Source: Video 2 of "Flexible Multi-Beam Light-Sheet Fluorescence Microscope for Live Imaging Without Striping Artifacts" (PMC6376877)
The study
The authors build a light-sheet fluorescence microscope in which an acousto-optic deflector splits one 488 nm laser beam into several static angled sheets or rapidly pivots a single sheet. They test how the illumination mode affects image uniformity, in bead samples and in live zebrafish larvae.

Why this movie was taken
It is the live-imaging test. Resting-state activity is recorded in one brain plane of a 5-day-old Tg(elavl3:H2B-GCaMP6s) larva, albino background, treated with d-tubocurarine to limit movement and held in agarose. All neurons carry the calcium sensor GCaMP6s in their nuclei (brighter when calcium rises); yellow is a display colour. The three panels show the same plane under different illumination. They are unlabelled; from the order in the text they are probably, left to right, one static sheet, seven static sheets and one swept sheet. The printed clock runs from 0 to 9960 ms, about 20 ms per frame. No scale bar is visible.

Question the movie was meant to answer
How do the image of the brain plane and its fluorescence over time compare among the three illumination modes?

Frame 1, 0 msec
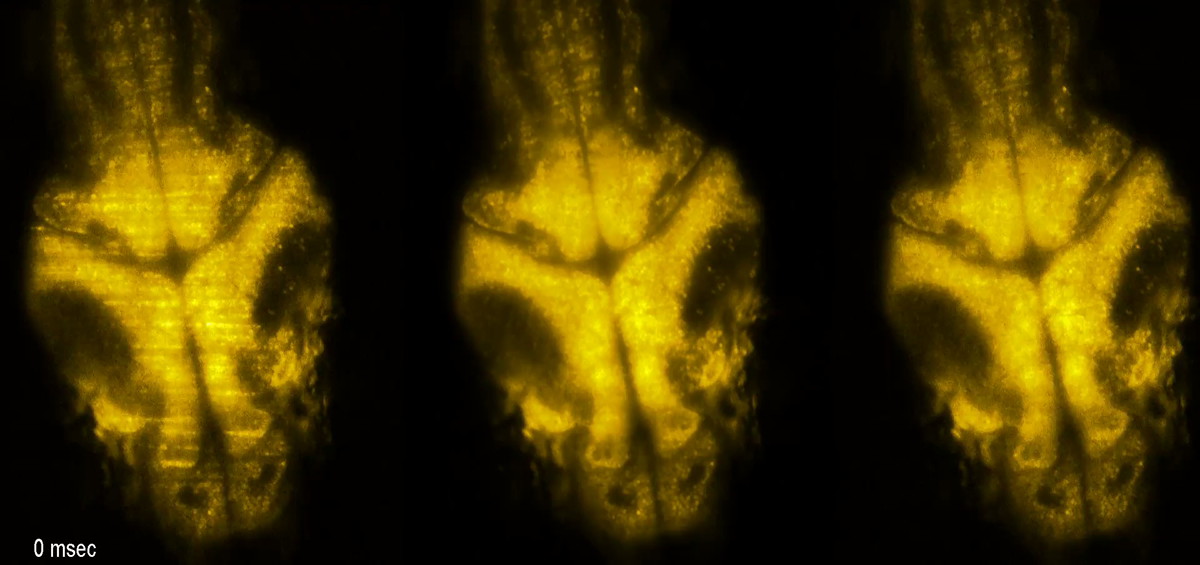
The larva's brain is seen in a horizontal optical section, with the hindbrain tapering toward the spinal cord at the top and the forebrain at the bottom. Behind the midbrain lies the cerebellar and anterior hindbrain region. The optic tectum packs its neurons in a thick layer beside the midline, and small lobes at its front are probably the habenulae, with the telencephalon beyond. Because H2B holds GCaMP6s in nuclei, cell-body layers shine, while the lateral tectal neuropil, made of axons and dendrites, stays dark apart from scattered nuclei. The dark Y between the lobes is probably ventricle and midline space.

When neurons fire, calcium enters and spreads to the nucleus, where GCaMP6s brightens; nuclear signals typically rise and decay over seconds. Tubocurarine blocks nicotinic receptors at the muscle, limiting movement while the brain stays spontaneously active. The test is whether illumination distorts this readout.

Sensor fluorescence fills the cell layers in every panel, but a single frame cannot separate calcium level from expression or cell density. Stripes cross both tectal halves in the presumed single-sheet panel, ignoring anatomical borders, so they are shadows from tissue scattering or absorbing the light, not activity. The other two panels show those layers as nearly continuous.

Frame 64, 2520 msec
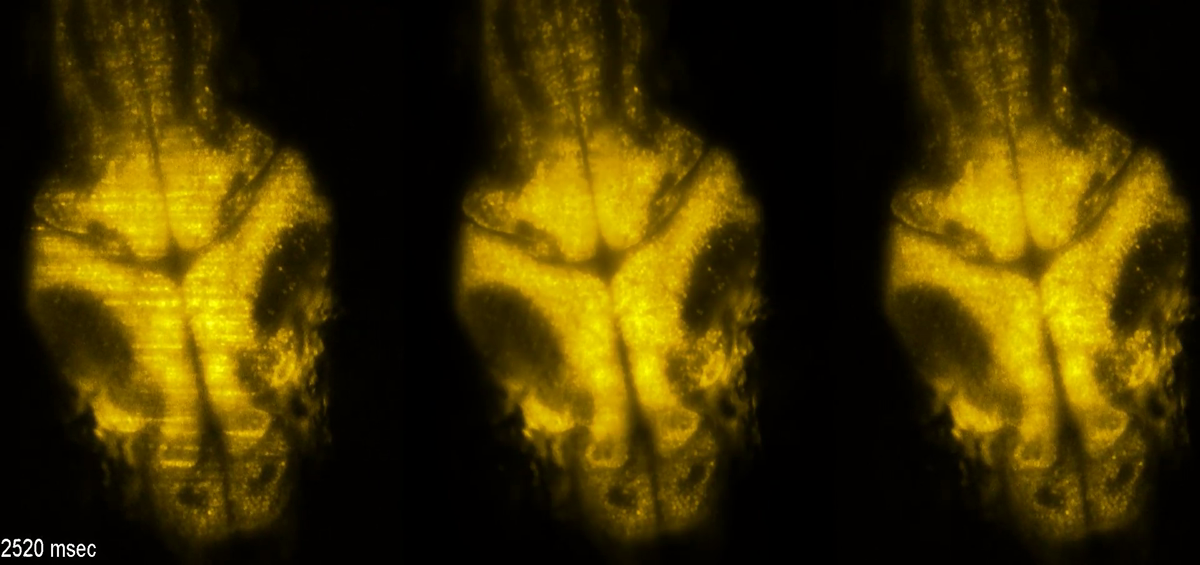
One telencephalic neuron, just in front of a probable habenula, switches on while the rest of the brain looks steady. In the presumed swept-sheet panel its nucleus starts to brighten at about 1.5 s and is about 40% above rest by 2.5 s; the same nucleus begins a smaller rise in the presumed single-sheet panel at about 2.2 s. The signal is confined to one nucleus and builds over about a second, as calcium entering the nucleus would make it. The onsets differ and the shadows in the panels do not match in time, so the panels are probably separate recordings, and the similar timing may be chance. The brain outline holds still.

In the presumed single-sheet panel, the shadow lines over the mid-tectum travel forward, toward the forebrain, crossing several nuclei within about half a second. They slide at the same time in both lobes, as shadows would and a firing population would not. Blood cells moving along a vessel in the light path are the likely cause, though none are seen. Such a passing line could mimic a calcium signal in a single nucleus.

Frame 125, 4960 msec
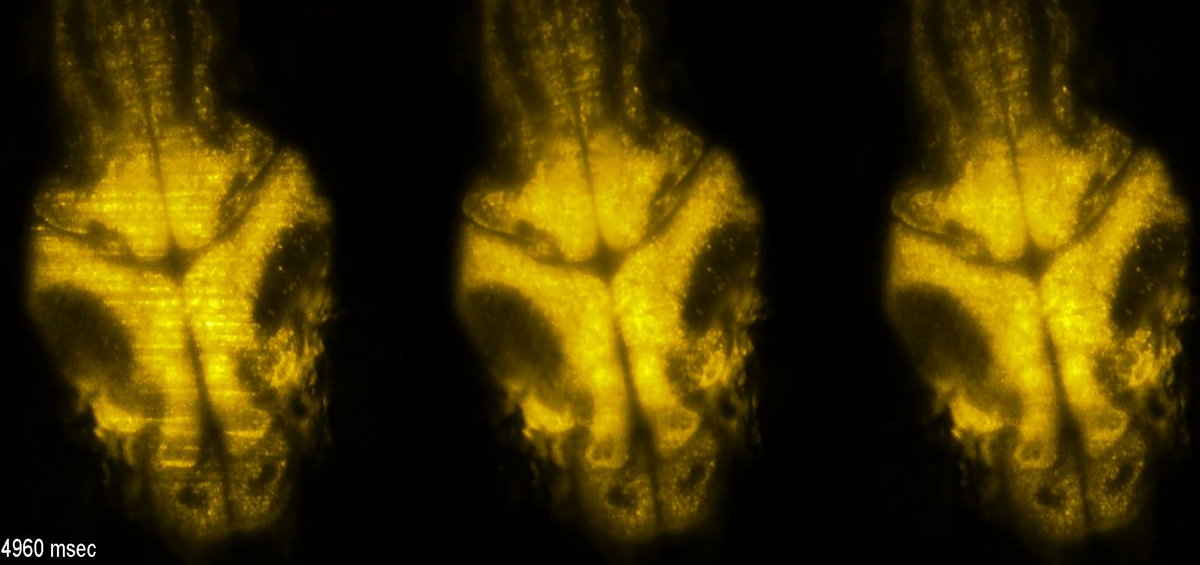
The active telencephalic neuron reaches its peak and begins to recover. In the presumed swept-sheet panel its nuclear GCaMP6s peaks at about 3.2 s, some 45% above rest, and has clearly declined by 4.9 s; in the presumed single-sheet panel it peaks near 3.1 s at about 25%. A fall lasting seconds fits calcium clearing from a nucleus. The same nucleus brightens only weakly in the presumed seven-sheet panel, where frame-to-frame changes are strongly smoothed, so that panel may hide small events. Most tectal and hindbrain nuclei keep their brightness, and the paralysed larva stays still.

In the presumed single-sheet panel, a bright line crossing both tectal lobes just in front of the ventricular junction fades near 4.1 s as its neighbours change, while other lines slide forward through the mid-tectum. In the telencephalon, a row of nuclei on both sides of the midline flashes together near 3.1 s and between 3.4 and 4.0 s, each flash lasting a few tenths of a second. That is too brief for nuclear calcium and too well aligned for firing. Many other bands stay put, probably shadows of fixed tissue.

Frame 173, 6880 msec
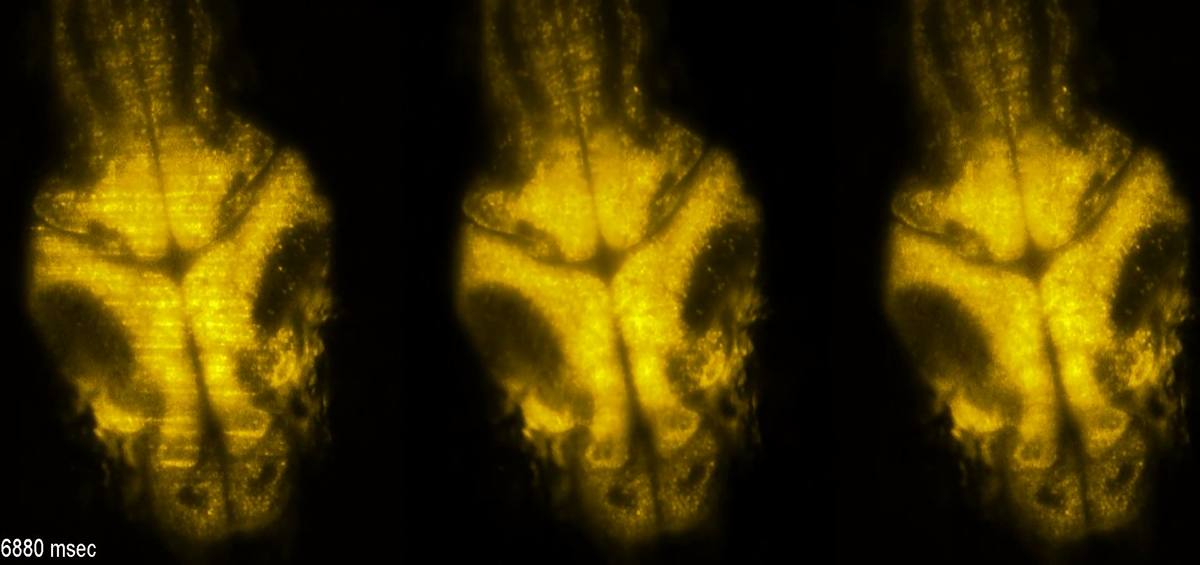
Individual forebrain neurons are at different stages of their calcium signals. The telencephalic nucleus that peaked near 3 s has fallen to about half its rise by 5.4 to 6 s, so its nuclear calcium clears over a few seconds. In the presumed single-sheet panel, a nucleus in the rim of one probable habenula has been climbing and peaks near 6.2 s, nearly 30% above rest. A bright band lies nearby, so its size there is less certain, but its slow rise is confined to one nucleus. Packed tectal and hindbrain nuclei show no comparable change.

In the presumed single-sheet panel, the mid-tectal lines soften at about 5.7 to 6.2 s and are stronger again by 6.6 s. They are still sliding forward as they weaken and return, which points to obstacles moving along the light path to the mid-tectum, probably blood cells in a vessel. A laser power change would alter the whole plane together. The telencephalic row flashes again near 5.5, 5.7 and 6.4 s, and bands through the habenulae and cerebellum persist.

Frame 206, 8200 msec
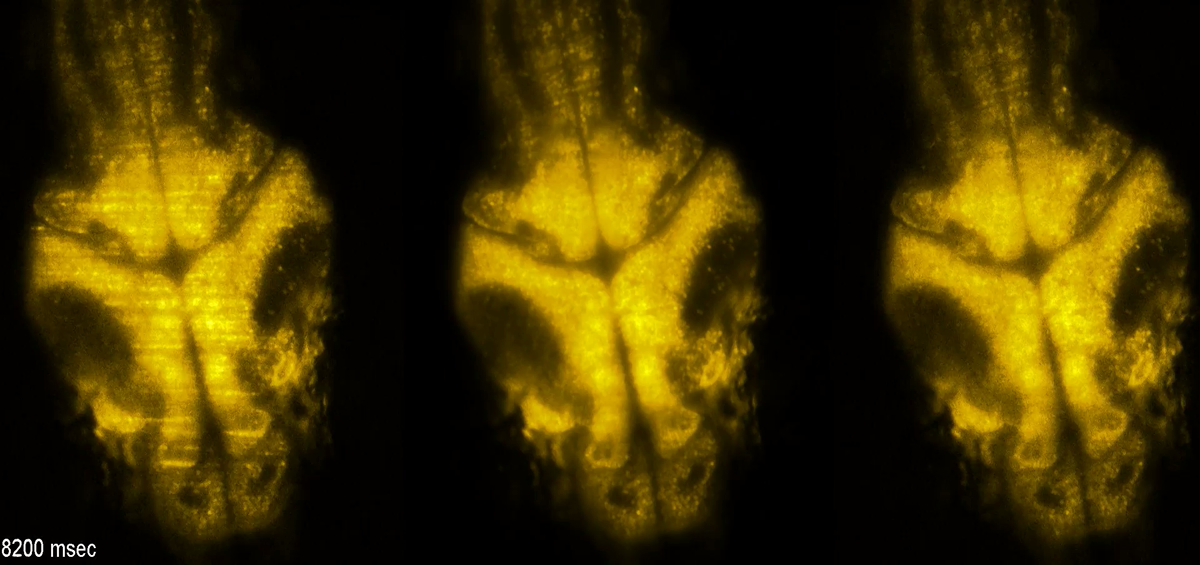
The illumination, more than firing, produces the strongest sudden brightening in this interval. In the presumed single-sheet panel, a row of nuclei on both sides of the telencephalic midline brightens together at about 7.8 s and is dark again by 8.3 s, the brightest nuclei gaining about a third or more. Nearby nuclei just off the row do not follow, and the decay is far quicker than the seconds-long falls of the true single-nucleus signals seen here. Probably a gap or focusing effect between passing blood cells lets more light along that line.

This is a direct case of false coupling: left and right forebrain neurons rise and fall together because they share a light path. In the mid-tectum the lines keep sliding forward and are weak near 8.0 s. The general softening of tectal and cerebellar bands at 8.2 s appears in all panels as grain and comes from a refresh of the compressed video, so it says nothing about light reaching the tissue.

In the same panel one telencephalic nucleus brightens slowly, over seconds, without its neighbours, and is probably firing. In the two more even panels the packed nuclei keep their glow.

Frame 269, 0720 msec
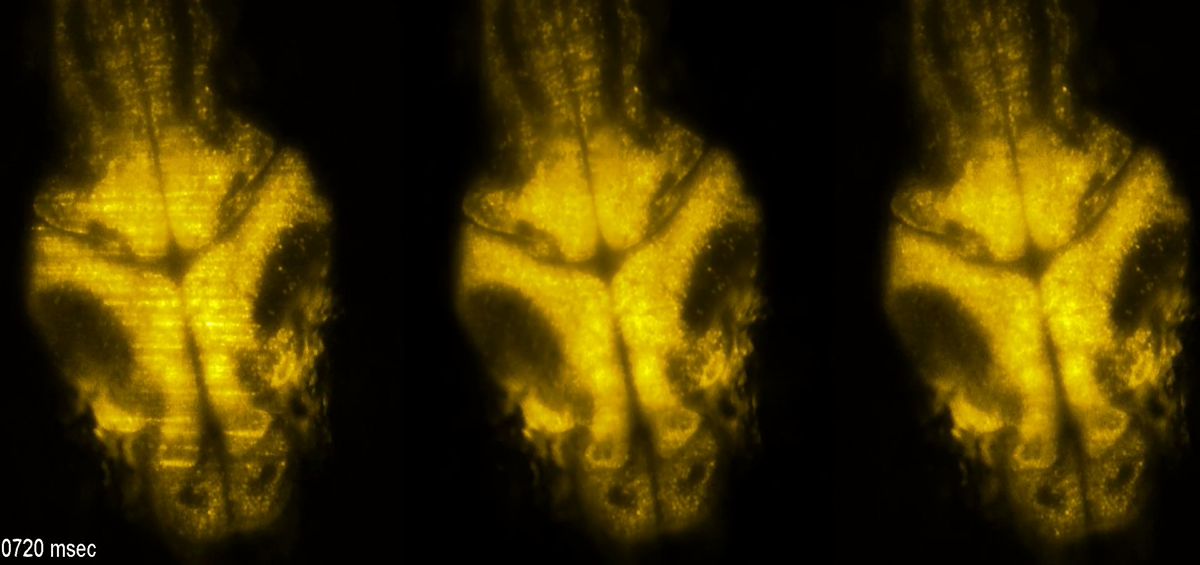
Two forebrain nuclei in the presumed single-sheet panel carry slow, separate signals. One at the rim of a probable habenula starts rising near 8.2 s, peaks at about 9.6 s, some 20% above rest, and is fading at the end; a telencephalic nucleus reaches a broad peak near 10.1 s at about 30%. Each is confined to one nucleus and changes over seconds, so both are probably calcium signals. The packed tectal, cerebellar and hindbrain nuclei in the two more even panels show no rise that stands out.

In the same striped panel, mid-tectal lines keep moving forward, sometimes stalling for about a second before sliding on. Stop-and-go travel fits blood cells in a narrow vessel better than shadows of stationary tissue changing in strength. The telencephalic row flashes on both sides near 9.9 and 10.2 s. Cerebellar bands look crisp, but their strength has changed little.

The clock runs from 9960 to 0000 with the zeros padded, while the lines continue without a jump, so it has lost its leading digit and these frames are about 10.7 s in.

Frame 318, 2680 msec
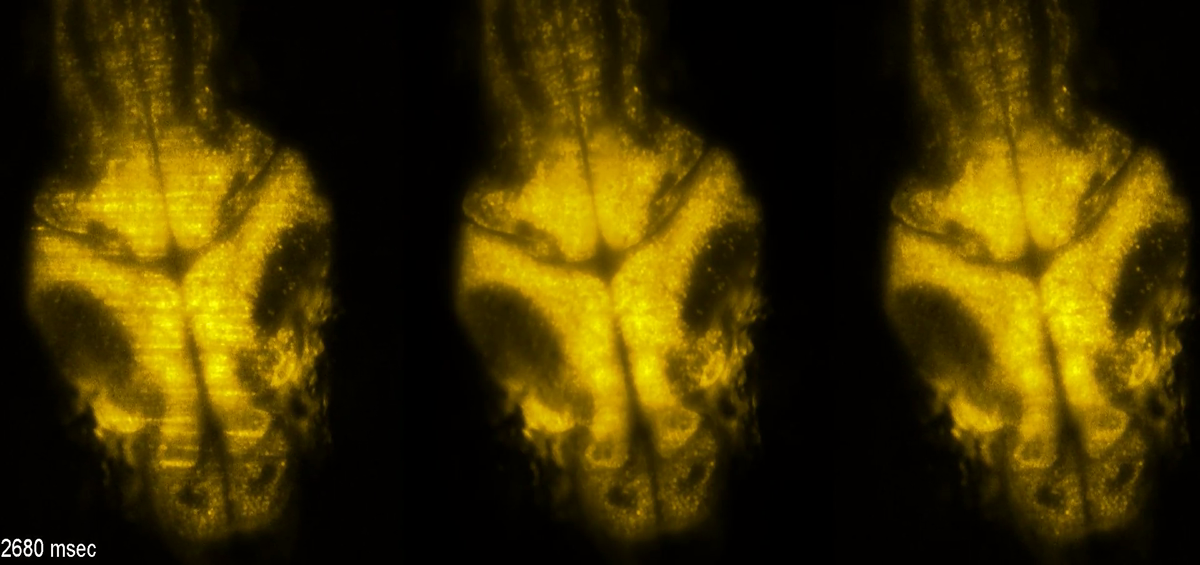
One telencephalic neuron gives a modest signal in the presumed swept-sheet panel, rising from about 1.3 s on the clock to some 17% above rest near 2.3 s. The same nucleus had been active earlier in the presumed single-sheet panel and is declining there, so the two panels probably show different stretches of spontaneous activity. Packed tectal, cerebellar and hindbrain nuclei keep their glow, and the brain stays still.

In the presumed single-sheet panel, excitation of the mid-tectal neurons rises and falls as lines pass. The sharp lines weaken within about half a second, return by 1.5 s and weaken again by 2.7 s, while bands through the cerebellum and habenulae largely persist. They slide forward at roughly two nuclear widths per second on average, faster in bursts, so a bright group of nuclei can dim and recover as a line moves over it. Moving blood cells would produce this; tissue shadows that only blurred in place would not travel. A telencephalic row also flashes on both sides near 1.3 s.

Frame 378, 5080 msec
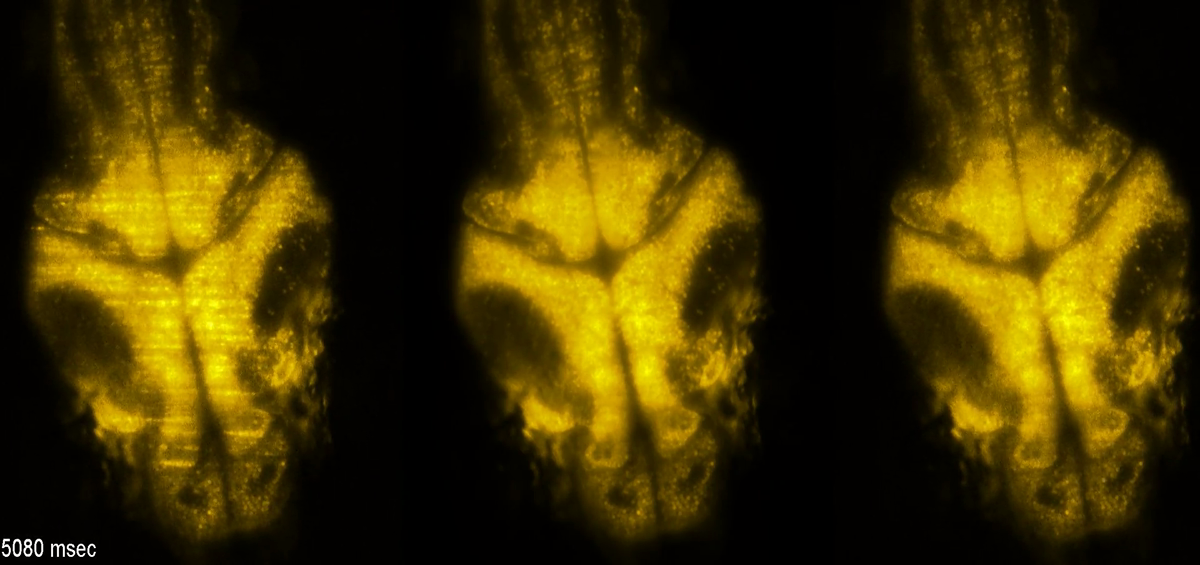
A nucleus in the sparse region beside the front of the tectal cell layer brightens slowly in the presumed swept-sheet panel. It starts near 2.5 s on the clock and is roughly a quarter above rest by 5.1 s, while its surroundings stay level. A slow, single-nucleus rise fits sustained firing in that neuron. The packed tectal, cerebellar and hindbrain nuclei show nothing comparable, and paralysis still holds the brain steady.

In the presumed single-sheet panel, mid-tectal neurons are lit fairly smoothly until about 3.1 s. Lines sharpen from 3.2 s and then almost stop, creeping forward until about 4.7 s before sliding on quickly. Some cross into the edge of the neuropil, where nuclei are sparse, which fits uneven excitation. A near-halt followed by fast travel suggests blood cells held up and then released in a narrow vessel, though they are not seen. As movement resumes, the row of telencephalic nuclei flashes on both sides from about 4.7 to 5.2 s, its longest flash so far. A pause this long would be hardest to tell from a calcium signal by timing alone.

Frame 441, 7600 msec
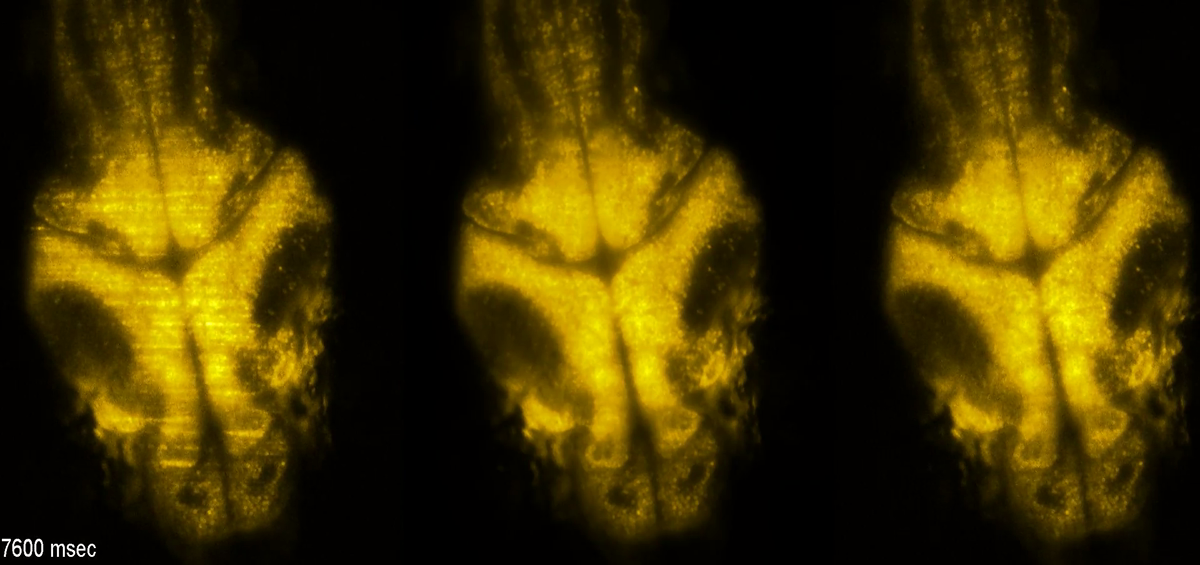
The nucleus beside the front of the tectal layer stays bright in the presumed swept-sheet panel, peaking near 5.8 s on the clock at about 25% above rest and declining only slightly by the end. In a nuclear sensor, a plateau this long suggests continued or repeated firing. Packed tectal, cerebellar and hindbrain nuclei keep their glow, and the paralysed brain stays in place.

In the presumed single-sheet panel, the mid-tectal neurons go through another cycle of uneven excitation. The lines weaken by about 6.0 s, are faint from 6.2 to 6.7 s, and are strong again from about 7.0 s, sliding forward as they return. A refresh of the compressed video near 6.3 s adds grain to every panel and exaggerates the faint phase. In the cerebellar region of one side, fainter lines drift the other way, toward the hindbrain, so the two regions are probably shadowed by flow in different vessels.

Nuclear GCaMP6s can brighten within several hundred milliseconds of strong firing, so a neuron in a re-forming line could pass for one starting to respond. The line's course across both lobes and its movement argue against that.

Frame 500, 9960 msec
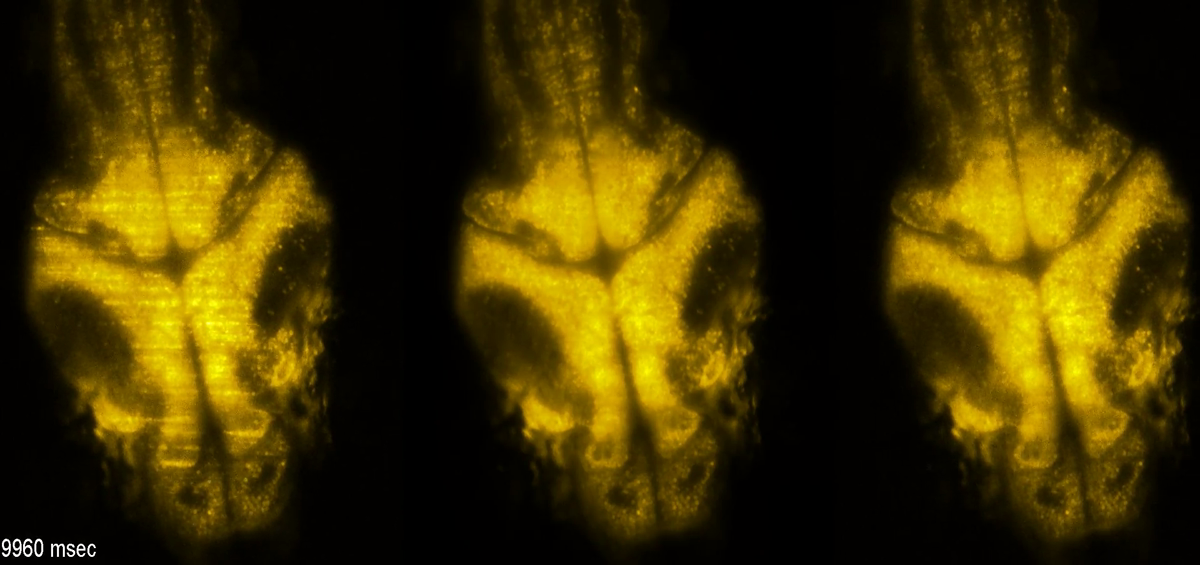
A second telencephalic neuron, beside the dark core of its lobe, switches on near the end. In the presumed swept-sheet panel its nucleus starts rising at about 7.7 s on the clock, peaks near 8.6 s at about 45% above rest and is slowly falling at 9.96 s; in the presumed single-sheet panel the same nucleus begins a smaller rise at about 9.0 s. A rise within a second followed by a slow fall in one nucleus is what a burst of firing should give. The packed tectal, cerebellar and hindbrain nuclei still show nothing that stands out.

In the presumed single-sheet panel, mid-tectal lines weaken by about 8.8 s and are strong again from 9.5 s, still travelling forward, while those through the cerebellum and habenulae largely persist. The telencephalic row flashes near 9.0 s. Separate light paths vary independently, which fits blood cells better than whole-brain motion.

From start to end, mean brightness stays within about 1% in the single- and swept-sheet panels but falls about 4% in the presumed seven-sheet panel, perhaps from bleaching or a slow change in laser power. The clock advances 40 ms per frame, so the movie spans 20 s.

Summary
In this larva, most packed tectal, cerebellar and hindbrain nuclei hold a steady H2B-GCaMP6s glow, but a few single neurons, mainly in the forebrain, show calcium-like signals. In the presumed swept-sheet panel, a telencephalic nucleus rises from about 1.5 s, peaks near 3.2 s at 45% above rest and falls by half near 5.4 s. A nucleus beside the front tectal layer rises from about 12.5 to 15.8 s, and a second telencephalic nucleus rises at about 17.7 to 18.6 s. The presumed single-sheet panel also has slow single-nucleus rises, including two at the probable habenular rims near 6.2 and 9.6 s. The brain stays still throughout, consistent with tubocurarine blocking muscle.

In the presumed single-sheet panel, shadows cross both tectal lobes throughout. Mid-tectal lines travel toward the forebrain, stalling at about 13.2 to 14.7 s, and a telencephalic row flashes repeatedly on both sides. Most habenular and cerebellar bands stay in place. The clock loses its leading digit at 10 s, so the movie spans 20 s.

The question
The movie answers the image comparison clearly: shadows break up cell layers that look nearly continuous in the presumed seven-sheet and swept-sheet panels. It answers the fluorescence comparison in part. Under the presumed single sheet, moving shadows change mid-tectal lines by up to about 12%, and flashes brighten telencephalic nuclei by a third or more. The presumed swept panel keeps only faint remnants of these and shows single-nucleus signals clearly. The presumed seven-sheet panel looks as even, but it dims by about 4% and its fast changes are smoothed, perhaps by video compression, so it cannot be ranked against the swept one. Panel identities are inferred. Shadows do not match in time between panels, which suggests separate recordings, so differences in neuronal activity cannot be put down to illumination.

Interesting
1. Mid-tectal shadows slide forward in a stop-and-go way, while faint cerebellar ones on one side drift toward the hindbrain. Blood cells in separate vessels would explain this, and red cells crossing a light sheet are known to make neuron traces flicker in this line (PMC6158350). No blood cells are visible and no clear heartbeat rhythm emerges. An optical origin is very likely; blood flow is likely. Imaging labelled red cells alongside, or briefly slowing circulation, would test it.

2. Left and right telencephalic nuclei on one line flash together at about 3.4, 7.8 and 14.7 s, although nuclei just off the line do not. They would look strongly coupled in a correlation analysis. Flashes of a few tenths of a second, against seconds for the true nuclear signals, give a way to separate them. I am confident that these are illumination; recording the same row with the sheet entering from another direction would test it.

3. The same telencephalic nucleus rises within the first 2.5 s in both the single- and swept-sheet panels. This may be chance spontaneous firing, or a response to light coming on if recording began then; blue light onset is known to activate the larval habenula (PMC5670518). Confidence is low with so few recordings. Repeating the recording after long and short light exposure would test it.

